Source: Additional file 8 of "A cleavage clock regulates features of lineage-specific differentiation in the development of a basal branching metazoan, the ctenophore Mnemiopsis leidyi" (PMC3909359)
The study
The authors block cell division, DNA synthesis, transcription or translation in early embryos and ask what this does to two differentiated cell types: cells bearing comb-plate cilia, and photocytes, which make light with calcium-type luciferase-like photoproteins.

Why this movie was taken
It is the untreated control for the photocyte assay, to be compared with embryos whose cleavage was arrested. One live control animal (the one in Figure 7B) was kept undisturbed in the dark, typically 10 to 20 min, so the photoprotein was not used up, then briefly illuminated with blue light through a GFP filter set (excitation 470/40 nm, emission 525/50 nm) on a compound microscope. Brightness in the greyscale image reports photoprotein light; no dye or transgene is mentioned for this movie. Single panel; camera exposures were generally 0.5 to 1 s. Exact age, frame interval and scale are not given.

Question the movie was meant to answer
Where in a normal animal does stimulated light appear, and how does it behave over time?

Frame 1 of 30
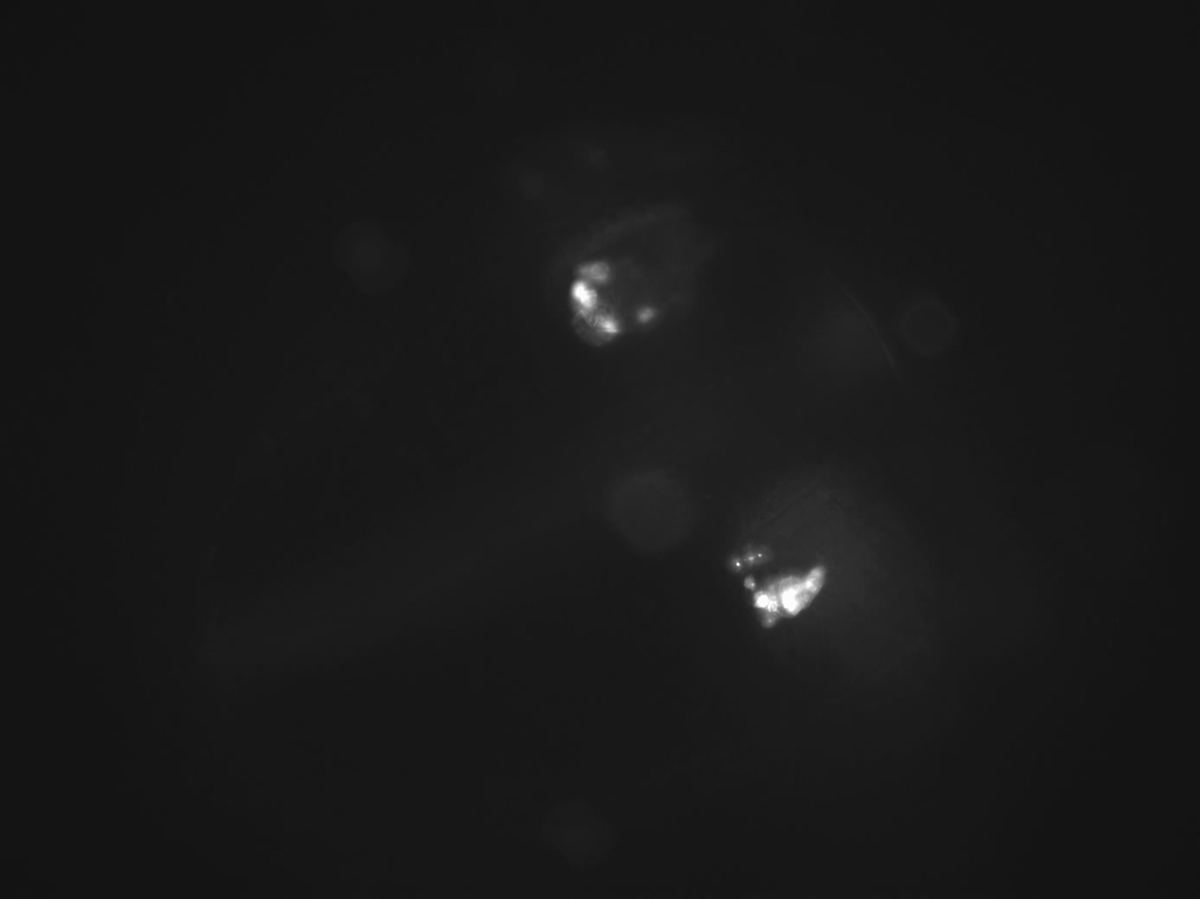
This is a young *Mnemiopsis* whose photocytes store a calcium-triggered photoprotein, a luciferase-like protein already loaded with coelenterazine and oxygen. In ctenophores generally, stimulation lets calcium into these cells, and each charged molecule then emits a single blue-green photon. Ctenophore photoproteins are also inactivated by light, and dark rest restores them in the living animal (PMC3570280). Other work places photocytes along the meridional canals beneath the comb rows (PMC3570280) and traces them to a different embryonic lineage from most comb-plate cells. This control asks where an intact animal makes light, and for how long, as the reference for cleavage-arrested embryos.

Signal is already confined to two separate groups of cells, both so bright that their cores saturate the camera. One forms a broken arc of patches with a small outlier; the other is a dense mass with a few point-like spots beside it, perhaps single cells or parts of them. The dim body gives their setting: a pale band, probably the pharynx, runs inward from one end toward a dome at the other that is probably the apical organ, and the groups flank its inner part. The arc sits inside an oval body with wispy tissue beyond it, probably a tentacle bulb and its tentacle. Comb plates and canals cannot be identified.

Whether these cells are emitting is unsettled. The body and even blurred specks around it are visible, so blue excitation probably also evokes some fluorescence. Seeing light switch on and then decay in place would favour discharge; a fade alone would not, because pigment can bleach.

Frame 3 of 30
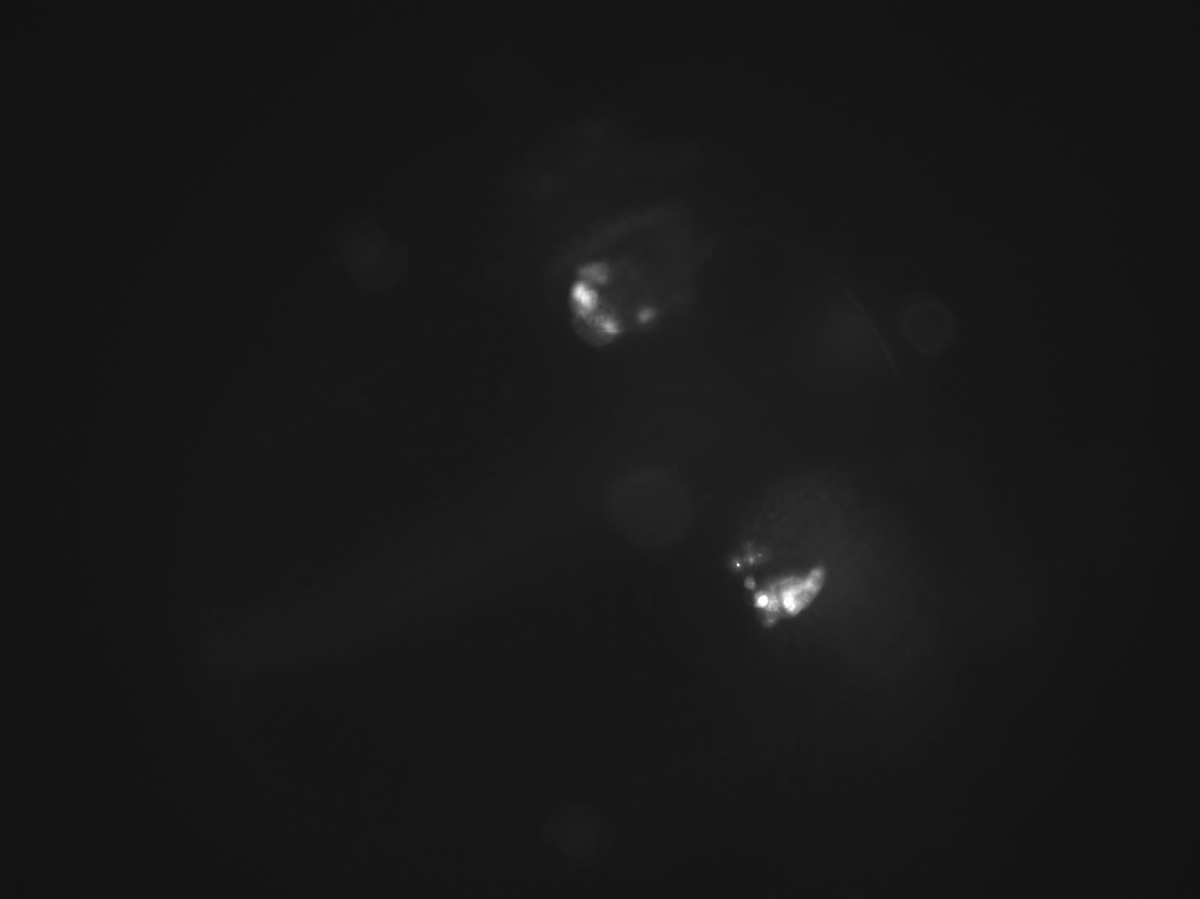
The light-producing cells are probably already past their peak. Both groups dim steadily over these frames, by roughly a sixth in most places and nearly a quarter in the arc's lower patch, while the lit area stays the same and no new cells join. In photoprotein systems generally, each charged molecule emits once and recharging is slow, so light falls as the charged pool is spent or as calcium is pumped back out of the cytoplasm.

The fall looks uneven, because one rounded spot in the dense mass, probably a cell or cell cluster, stays white while the tissue around it fades. Its centre is saturated, however, and its unsaturated rim dims as fast as the broad part of the mass. There is therefore no evidence yet that this cell holds more photoprotein or keeps its calcium raised for longer.

The lamp is not the cause, since blurred specks outside the lit tissue keep their brightness. Fading still does not prove discharge: blue light could also bleach a fluorescent pigment, or inactivate the photoprotein without emission.

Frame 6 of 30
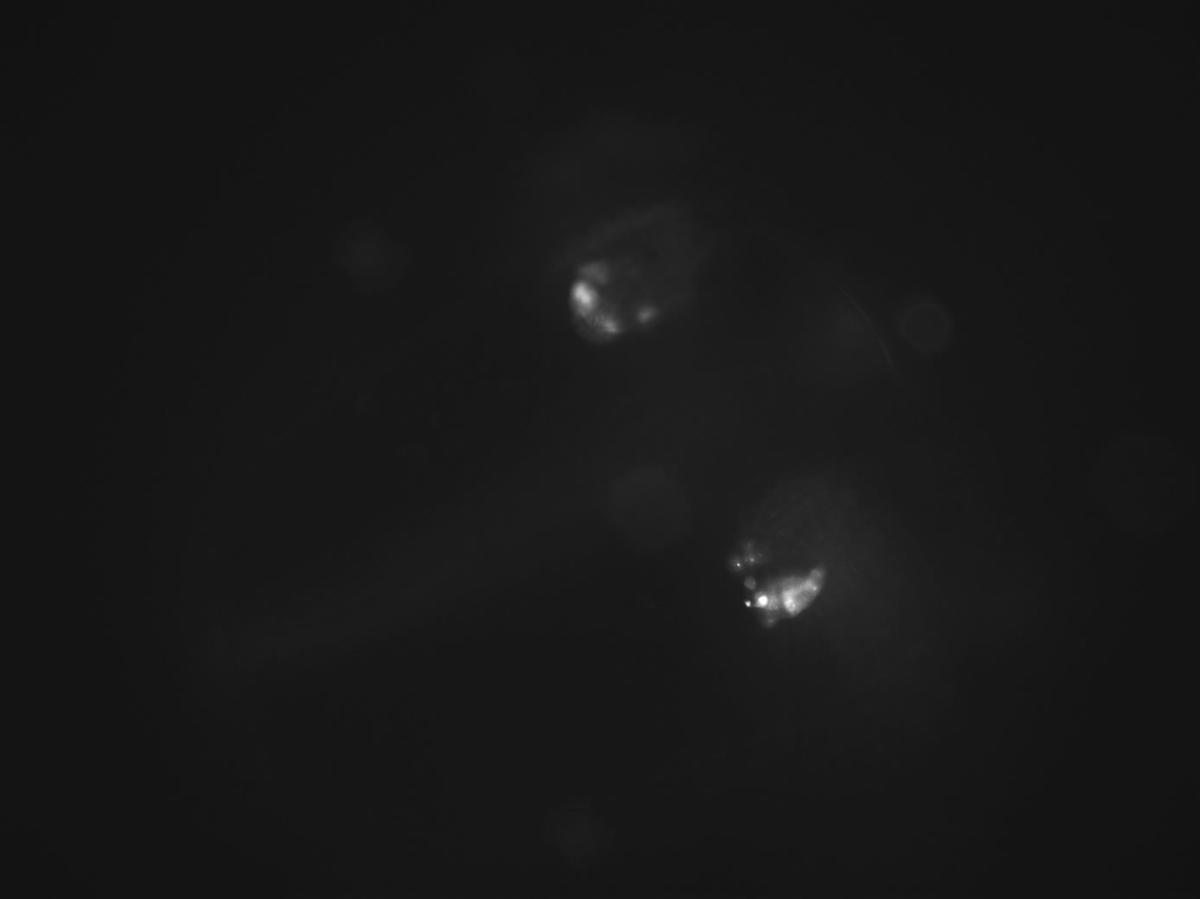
The two established groups keep losing light without shifting or changing outline, while two new point sources switch on in the dense mass in the same frame. The arc's patches and the broad part of the mass each fall by roughly a fifth, and the rounded spot's rim dims just as much, although its centre is still too bright to read. This shared decline still fits either a shrinking pool of active photoprotein or bleaching.

The new points are different. One is absent until the last frame, then appears very bright just outside the rounded spot; a weaker one brightens at the same moment near the tip of the broad part. If they are photocytes, or parts of them, calcium has probably risen there later than in their neighbours, which would mean that discharge is local rather than all together. Bleaching alone could not make them. Their neighbours stay in place, so the body has not simply moved, but fluorescent particles drifting into focus are still possible. One frame cannot decide; a fade in place would favour a cell's flash, and travel would favour a particle.

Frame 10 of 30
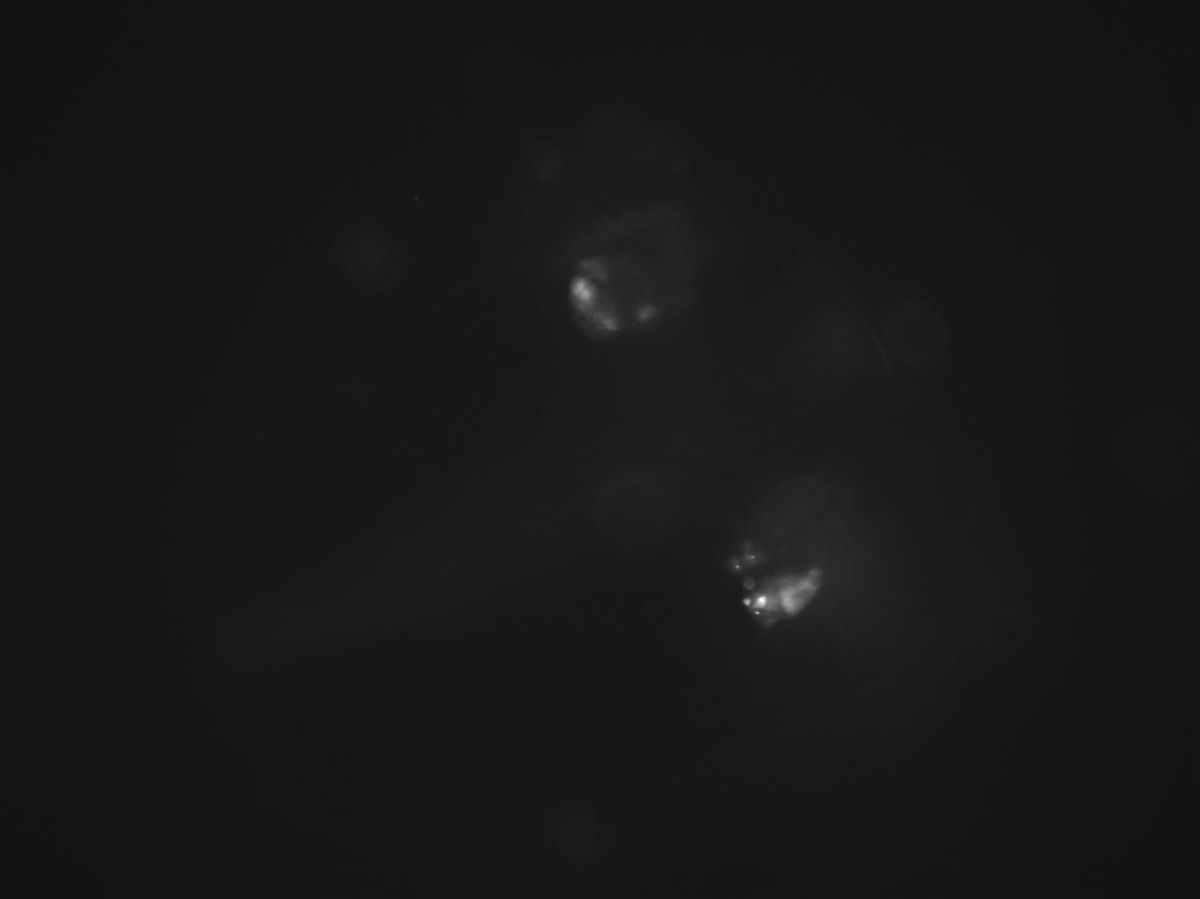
Light-producing sites in and beside the dense mass keep switching on locally while the established groups run down. The weaker point that lit at the mass's tip in frame 6 is a brief event: it sinks back to the level of its surroundings by about frame 9 without moving, as a local discharge should. The brighter one beside the rounded spot strengthens until frame 7, then turns from a crisp dot into a softer, broader one. Its peak drops by about a third, but its total light by only about a fifth, so much of the change is spreading. Calcium or active photoprotein spreading through one cell could do this, and so could a particle going out of focus.

A third, smaller point appears at frame 8 just below the gap between that site and the rounded spot, and grows slightly brighter to frame 10. Staggered onsets in one small area are hard to explain by bleaching, and probably mean that neighbouring photocytes, or parts of one, reach their calcium threshold at different times.

The arc and broad mass keep dimming gradually, and the arc gains no new sites. Their decline still cannot separate photoprotein loss from bleaching.

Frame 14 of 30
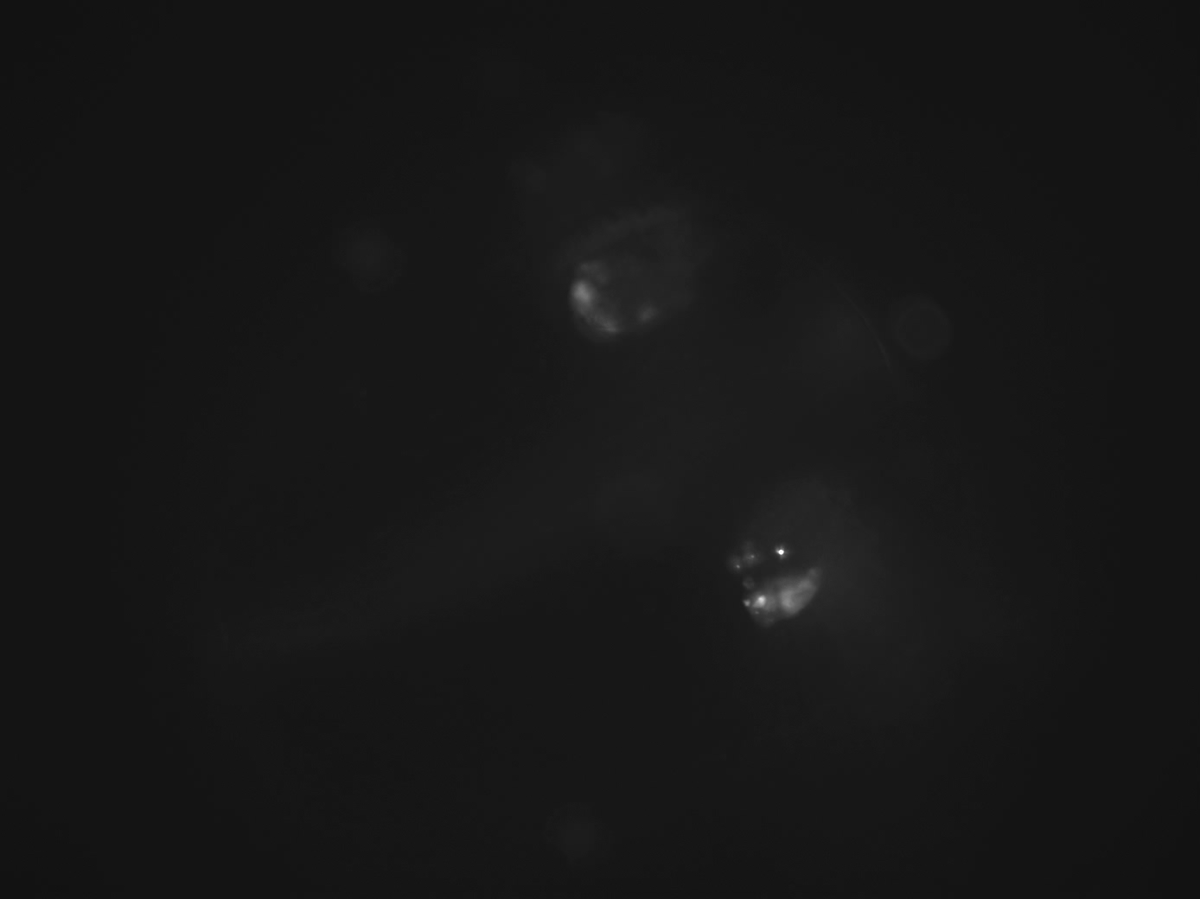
Another late-lighting site comes on in the brighter group while two earlier ones fade in place, so local, staggered activation continues. The small point that lit at frame 8 loses most of its light by frame 14 without moving, and the brighter frame-6 point is down to about half its peak. Light that switches on and then decays at a fixed spot fits local photoprotein discharge better than a drifting particle.

The new compact point appears at frame 13 in tissue that was dark one frame earlier, between the small cluster of spots and the tip of the broad mass. It is at once among the brightest sources, and at frame 14 it is in the same place and still bright. If it is a photocyte or part of one, calcium rose there within one frame interval and met a pool of photoprotein that was still charged despite the blue light. A fluorescent particle swept along a ciliated canal and then lodged could look the same; a slow fade in place would favour discharge.

The arc's patches and the broad mass dim a little more. The rounded spot is no longer saturated and now visibly fades with them. The arc again gains no sites.

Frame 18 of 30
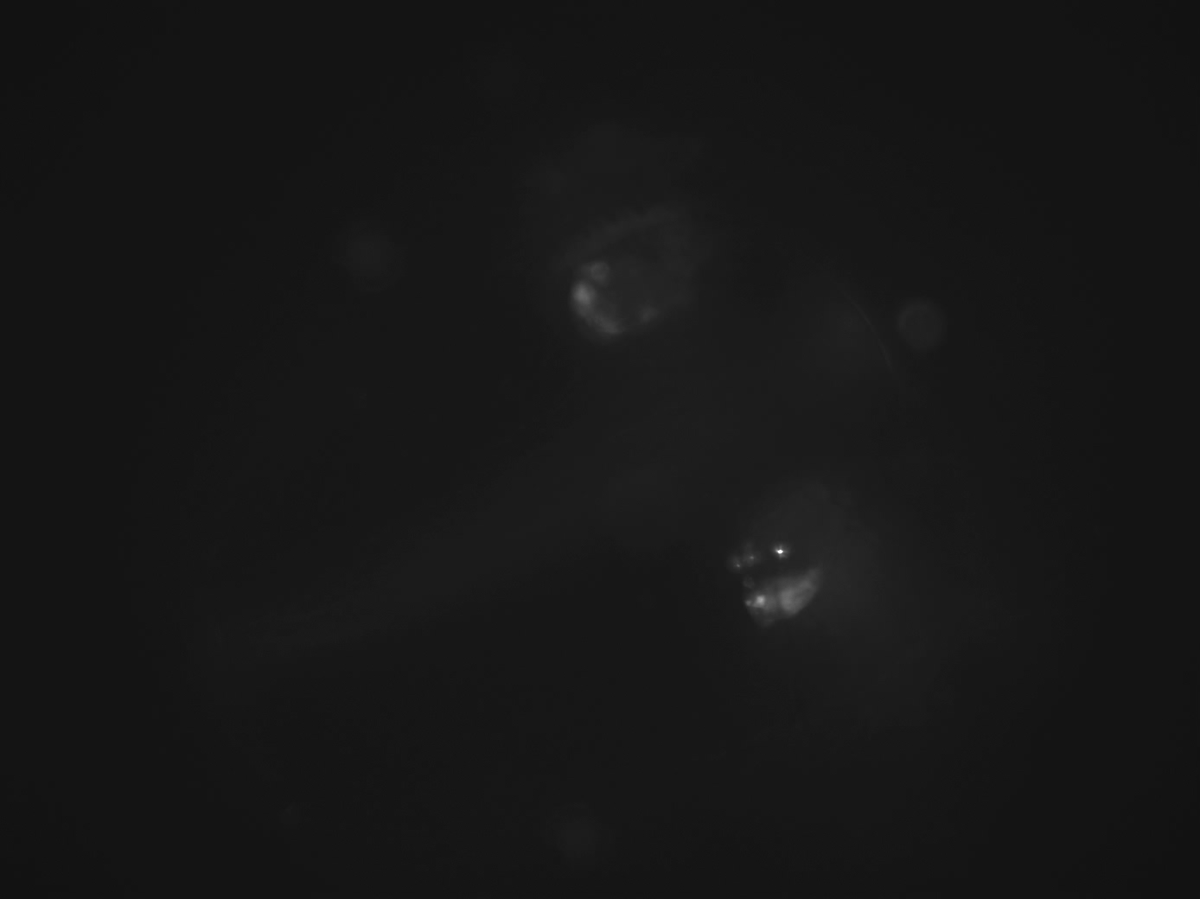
One old patch briefly brightens in this interval, while no lasting new site lights up and the remaining sites run down. The arc's uppermost patch gains about a tenth in light at frame 16 and becomes ring-like, then starts to dim again by frame 18. The neighbouring patches neither shift nor brighten with it. A weak second release of light by cells there is therefore possible, although a small focus change confined to that patch could look the same. A faint dot in the dense mass also flickers on at frame 15 and is nearly gone by frame 18.

The arc's main patches and the rounded spot dim a little more, in place, as expected if active photoprotein is being used up or inactivated faster than it is recharged; bleaching would look similar. The frame-8 point has now disappeared, and the frame-6 point is down to about a third of its peak, still in place. Both have behaved as local discharges should.

The frame-13 point behaves differently. It stays fixed, widens its glow and gains up to a fifth in total light by frame 16, then holds nearly level. A photocyte could do this if calcium stayed high and its photoprotein drained slowly, but ctenophore flashes are generally brief, so a lodged fluorescent particle also remains possible.

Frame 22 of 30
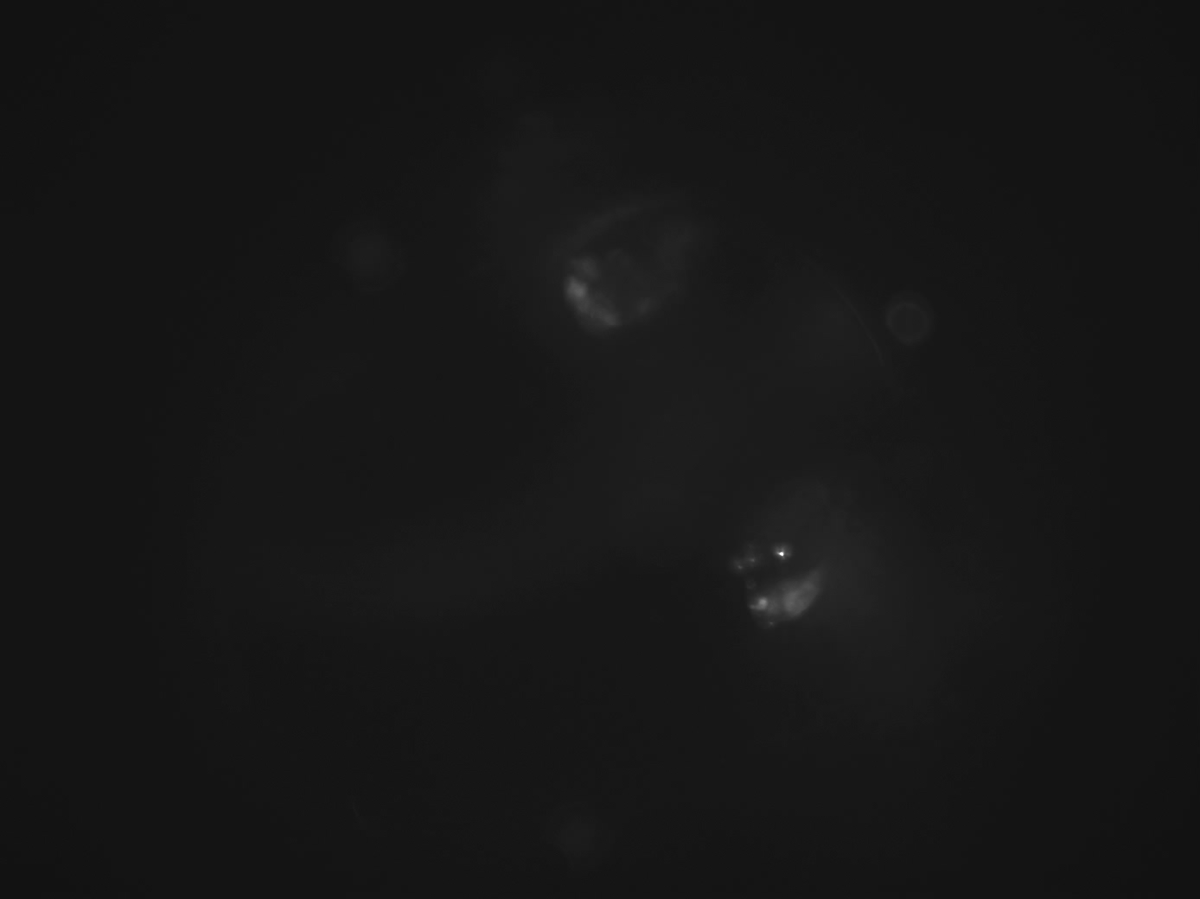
The animal changes posture from frame 21 while its existing light sources keep fading, and no clear new site lights up. The arc shifts a little away from the dense mass, while the outer end of the faint band across the body, probably the pharynx, swings sideways and the wispy tissue beside the arc is displaced. The body is therefore deforming and not just drifting as a whole. Gentle muscle contraction is a likely cause, although the frames show no stimulus.

With this movement the arc's lower patches blur and dim abruptly, so part of their loss is probably optical and not photoprotein loss. The uppermost patch had mostly lost its ring-like look and its small gain in light by frame 20, before the arc moved, so this movement does not explain that episode. A dim dot that sharpens at the mass's lower edge in frame 22 marks a place already lit at the start, which fits refocusing better than fresh discharge.

The rounded spot weakens further. The late point moves with the neighbouring mass, so it is probably held in or on that tissue. Its bright core shrinks slightly while its total light is nearly unchanged, too little to tell a draining photocyte from a lodged fluorescent particle.

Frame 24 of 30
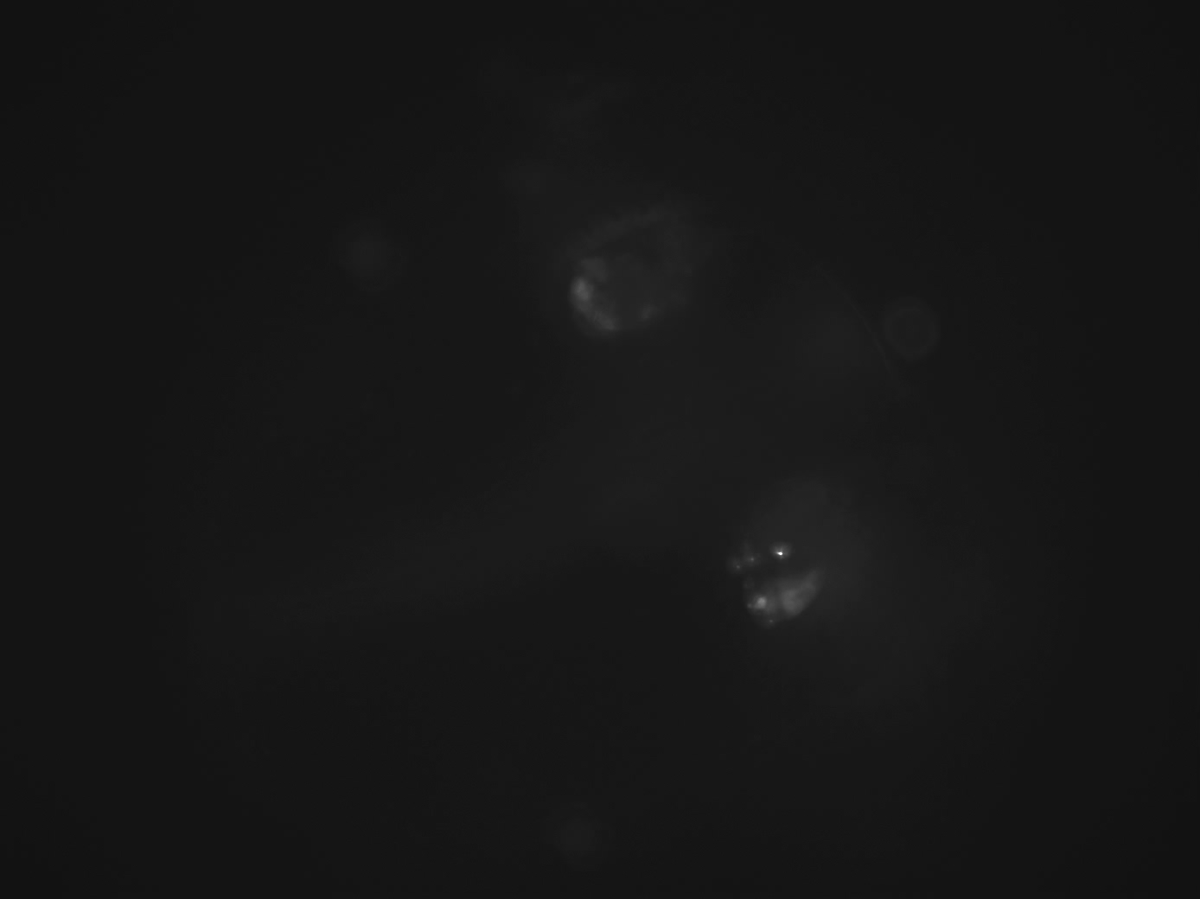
The animal keeps deforming gently while its light sources run down, and no new site switches on. The arc moves back toward the dense mass, and the faint band across the body shifts again, while the dense mass barely moves. Unequal movement of this kind fits weak muscle contraction or relaxation in the soft mesoglea better than drift of the whole animal, though slow rotation could contribute.

The arc's main patch dims by several per cent, but its small outlier regains some brightness as the tissue returns. That recovery is probably refocusing, and it shows that the outlier's preceding drop was at least partly optical. The broad mass loses a little under a tenth of its light while nearly stationary, and the rounded spot less, so slow loss of active photoprotein, or bleaching, is the likelier cause there.

The late point keeps its place beside the mass. Its centre still saturates the camera and so looks unchanged, but its total light has fallen by about a tenth. It has outlasted what a brief flash would predict, yet it has begun to fade in place, so a slowly draining photocyte and a lodged fluorescent particle remain about equally possible.

